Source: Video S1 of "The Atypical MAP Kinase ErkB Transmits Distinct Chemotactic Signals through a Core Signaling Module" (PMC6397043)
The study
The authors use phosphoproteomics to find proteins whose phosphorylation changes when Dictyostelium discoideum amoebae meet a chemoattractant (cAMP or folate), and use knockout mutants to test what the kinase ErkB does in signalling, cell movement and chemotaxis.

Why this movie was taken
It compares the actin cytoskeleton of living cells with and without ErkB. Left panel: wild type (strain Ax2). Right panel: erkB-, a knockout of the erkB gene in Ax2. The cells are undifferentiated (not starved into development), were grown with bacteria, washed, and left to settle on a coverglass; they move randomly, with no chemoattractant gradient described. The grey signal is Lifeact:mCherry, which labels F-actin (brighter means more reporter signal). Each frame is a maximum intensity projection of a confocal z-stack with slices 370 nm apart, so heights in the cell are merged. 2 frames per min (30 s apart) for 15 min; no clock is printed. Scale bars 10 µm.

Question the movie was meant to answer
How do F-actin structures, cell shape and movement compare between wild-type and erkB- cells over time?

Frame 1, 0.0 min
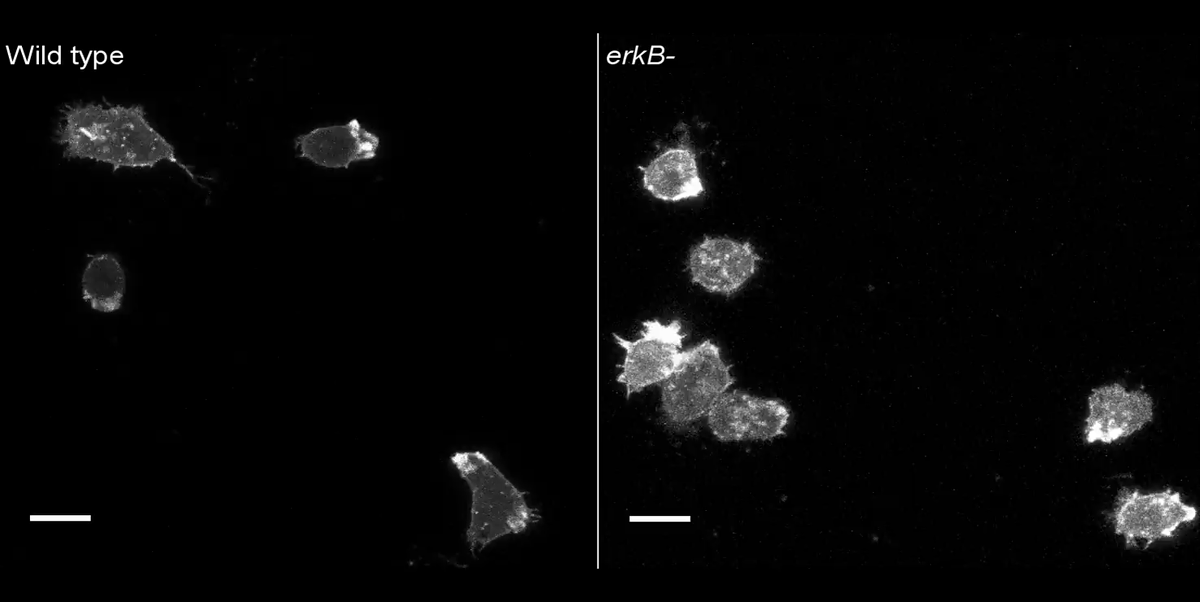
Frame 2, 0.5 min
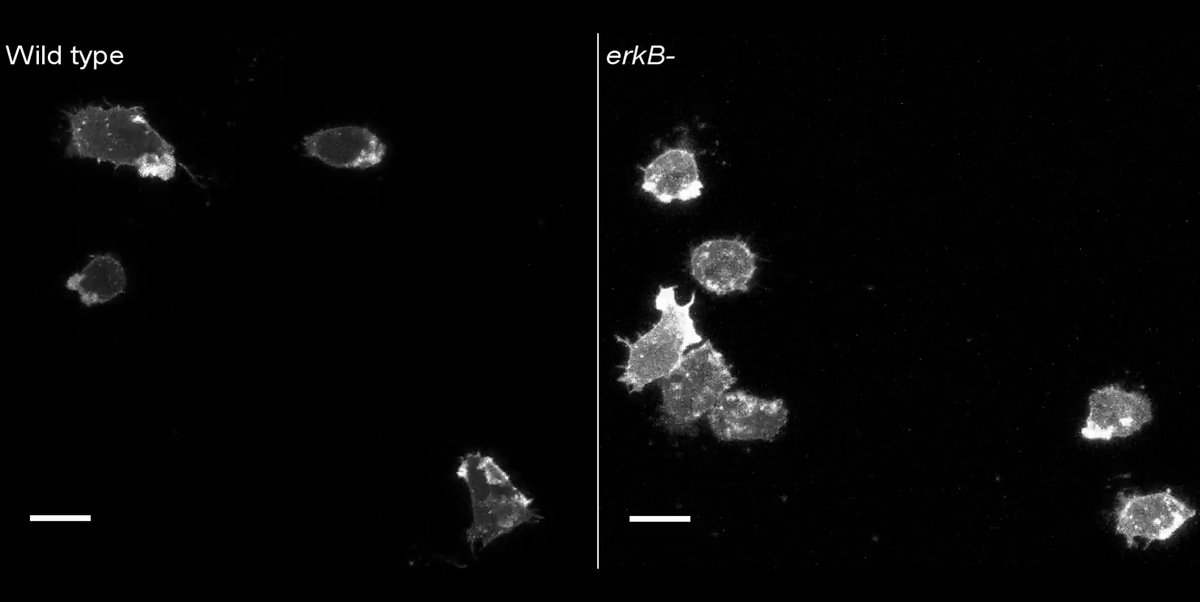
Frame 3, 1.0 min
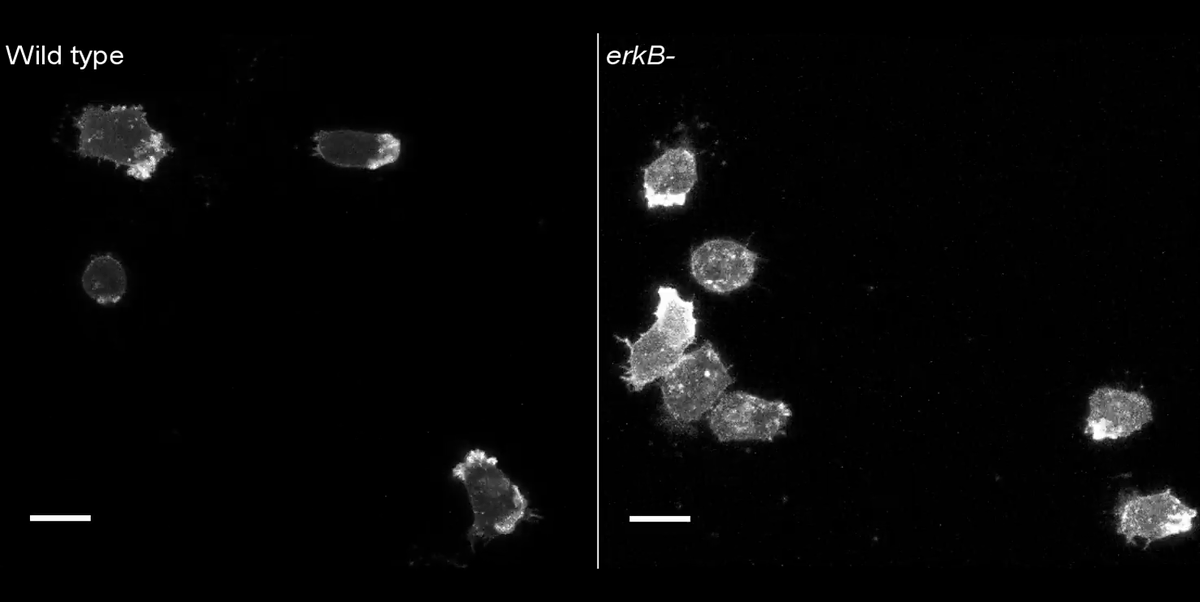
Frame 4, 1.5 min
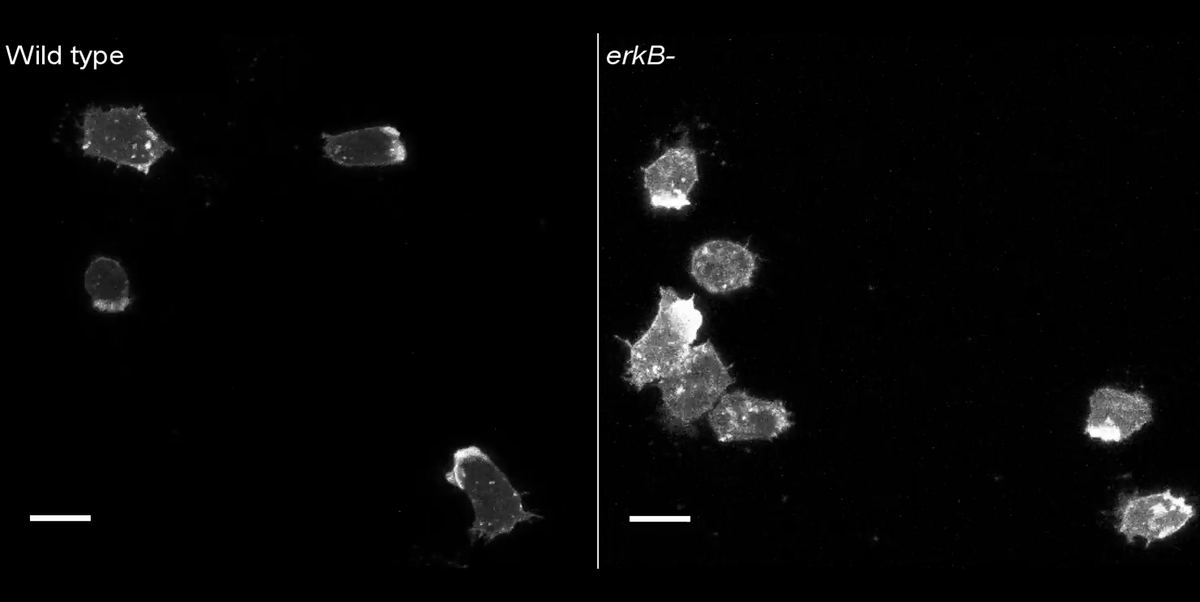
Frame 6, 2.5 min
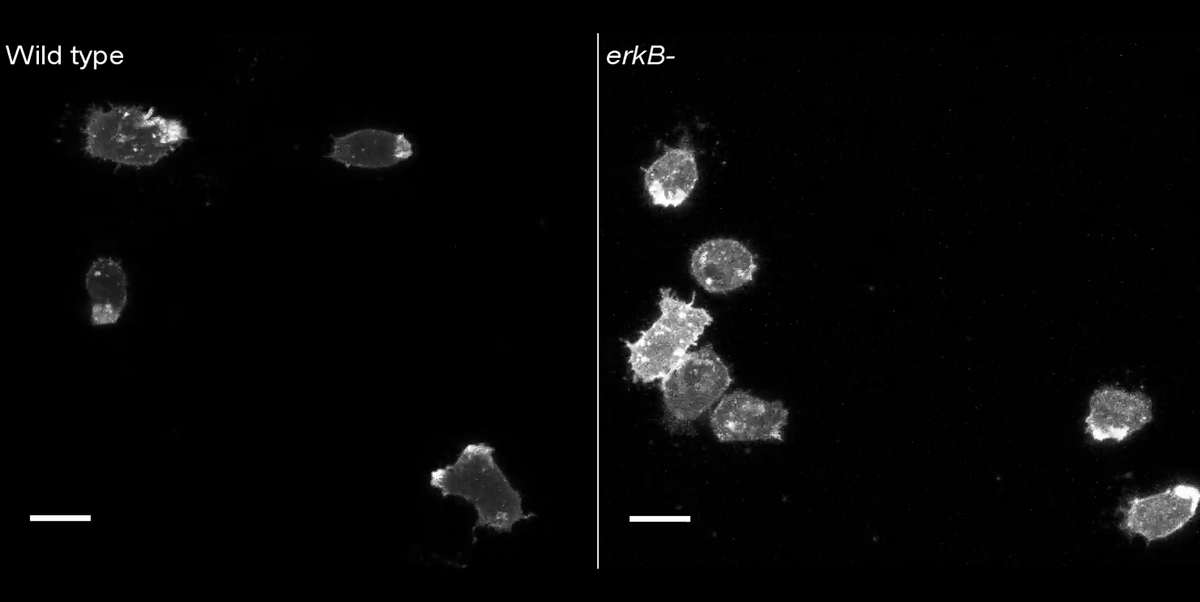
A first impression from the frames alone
Mutant cells repeatedly build an F-actin front at the same corner without moving the body. Frames: the isolated mutant makes, loses and remakes a dense lobe at the same corner (about 1.5, 3.5-5.5, 8.0, 10.0-11.0 and 12.0-14.5 min) while its body hardly moves. The uppermost mutant does much the same at one end. Known: in Dictyostelium, fronts normally couple to rear retraction and adhesion. Inference: ErkB loss may spare front initiation and site memory but impair the conversion of protrusion into traction, either through failed forward adhesion or through a rear that will not release. A persistent Ras/PIP3 patch or a local substrate bond could mark the corner. The cells are few, and one wild-type cell behaves similarly.

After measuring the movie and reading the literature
Mutant amoebae push at one corner, stay put
In this movie an amoeba lacking the kinase ErkB, and less clearly one neighbour, keep making actin-rich lobes on the same side without moving, which the paper already states; lobes return to the same side just as often in normal cells.

A crawling Dictyostelium amoeba pushes out an actin-rich front, grips, and draws its rear after it. The first reader noticed an erkB- cell that does the first step over and over at one corner but goes nowhere.

No test here can show why: adhesion, traction, myosin and Ras or PIP3 were not imaged, and rescue was not filmed. The comparison also has a counter-example: 1 of 4 wild-type cells protrudes without travelling and couples worse than all three mutants.

The behaviour itself is real. The isolated cell ends 0.3 um from its start after 14.5 min, while its lower-left corner brightens seven times, with gaps near 7.0 and 9.5 min. The tip advances and withdraws by nearly equal totals. The uppermost mutant is a weaker example: one nearly continuous lobe with a single rebuilding, gone by about 7-8.5 min. A third mutant is clipped by the frame edge, a fourth makes no large lobe, and three in a clump were not scored.

Two claims come apart. On coupling, with lobes matched for size, three of four wild-type cells move 0.5 to 0.8 um towards the lobe in the next minute; the two unclipped mutants move -0.08 and +0.06 um, the clipped one +0.18. With outlines scaled to brightness, both unclipped mutants keep front and rear within 1 um, while three wild-type rears advance 7-10 um. On position, successive lobes fall within 45 degrees in 15 of 16 wild-type steps and 9 of 10 mutant steps. An ordinary stable front is enough; a mutant-specific site memory is not supported.

Cautions: an early hint of rear retraction was mostly bleaching; mutants are about twice as bright and partly saturated; activity runs down in some cells of both panels. The lobes may be feeding ruffles, since uptake is normal in the mutant and folds curl inward.

The paper states the main point for this movie: projections are 'generally ineffective at moving the cell: cells formed local projections, but the rear remained anchored', and Figure 6H shows the same cells. Position memory of pseudopods is known in moving cells, and Scar phosphorylation, which follows adhesion, is normal without ErkB.

Conclusion: a true observation, clearest in one cell and already reported; what remains new is only a few counts, and they go against the site-memory idea.

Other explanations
1. Lobes are macropinocytic or phagocytic ruffles (about 30%, compatible with the kept claim). For: bacterially grown vegetative cells; bright folds that curl inward in frames 5-11 and 19-20 by eye; fluid uptake and phagocytosis are not significantly changed in erkB- (Figure S6D, F, G). Against: cup closure cannot be seen at 30 s in a projection. 
2. Few cells or cell state, not genotype (about 25%). For: WT3 behaves like the mutants; WT2 and WT3 stop making lobes after about 8-9 min. Against: the difference is present in the first 8 min and speed is reduced in larger assays. 
3. Reporter load or light damage (about 15%). For: mutants about twice as bright and partly saturated; the plasmid also encodes a PIP3-binding PH domain. Against: both strains carry it; unlabelled-assay speed loss. Brightness may also reflect the higher F-actin reported (Figure 6I). 
4. Attachment to debris. For: speckles beside mutant rears. Against: wild type leaves them too. 
5. Rear retracts while front fails. Fixed outline gave 3.7 um rear retraction in the top mutant; brightness-scaled outline gave 0.4-0.9 um, so mostly bleaching. 
6. Persistent Ras/PIP3 patch: untested.

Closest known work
Nearest: PMC6397043 (source; opened): same cells, same conclusion. Left as new: only the counts of return to one side and the size-matched coupling numbers. 
PMC7877599 (opened passages): pseudopod position memory about 20 s and polarity memory about 2 min; position memory normal in about 100 signalling mutants. Differs: moving cells, erkB- not found in the passages read. 
PMC7425996 (opened passages): Scar phosphorylation follows adhesion and sets pseudopod lifetime; unchanged in erkA-, erkB- and double nulls. 
PMC4758609 (searched inside, a check, few relevant passages; abstract opening): G-beta couples actin oscillators for polarity and movement; related idea, different gene.

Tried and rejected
Front more fixed in mutants than wild type: rejected by R overlap and step counts, 9 of 10 against 15 of 16. Rear retracting behind a stalled front: mostly bleaching. Smaller lobes as the whole explanation: size matching keeps the difference from 3 of 4 wild-type cells. Duplicated frames or drift: rejected. A false 20 um displacement of the second mutant came from a merged mask at the lower threshold; 0.3 um at the higher. Clump of three not scored. Literature searches gave no report of corner-fixed lobes in erkB- cells beyond the source paper.

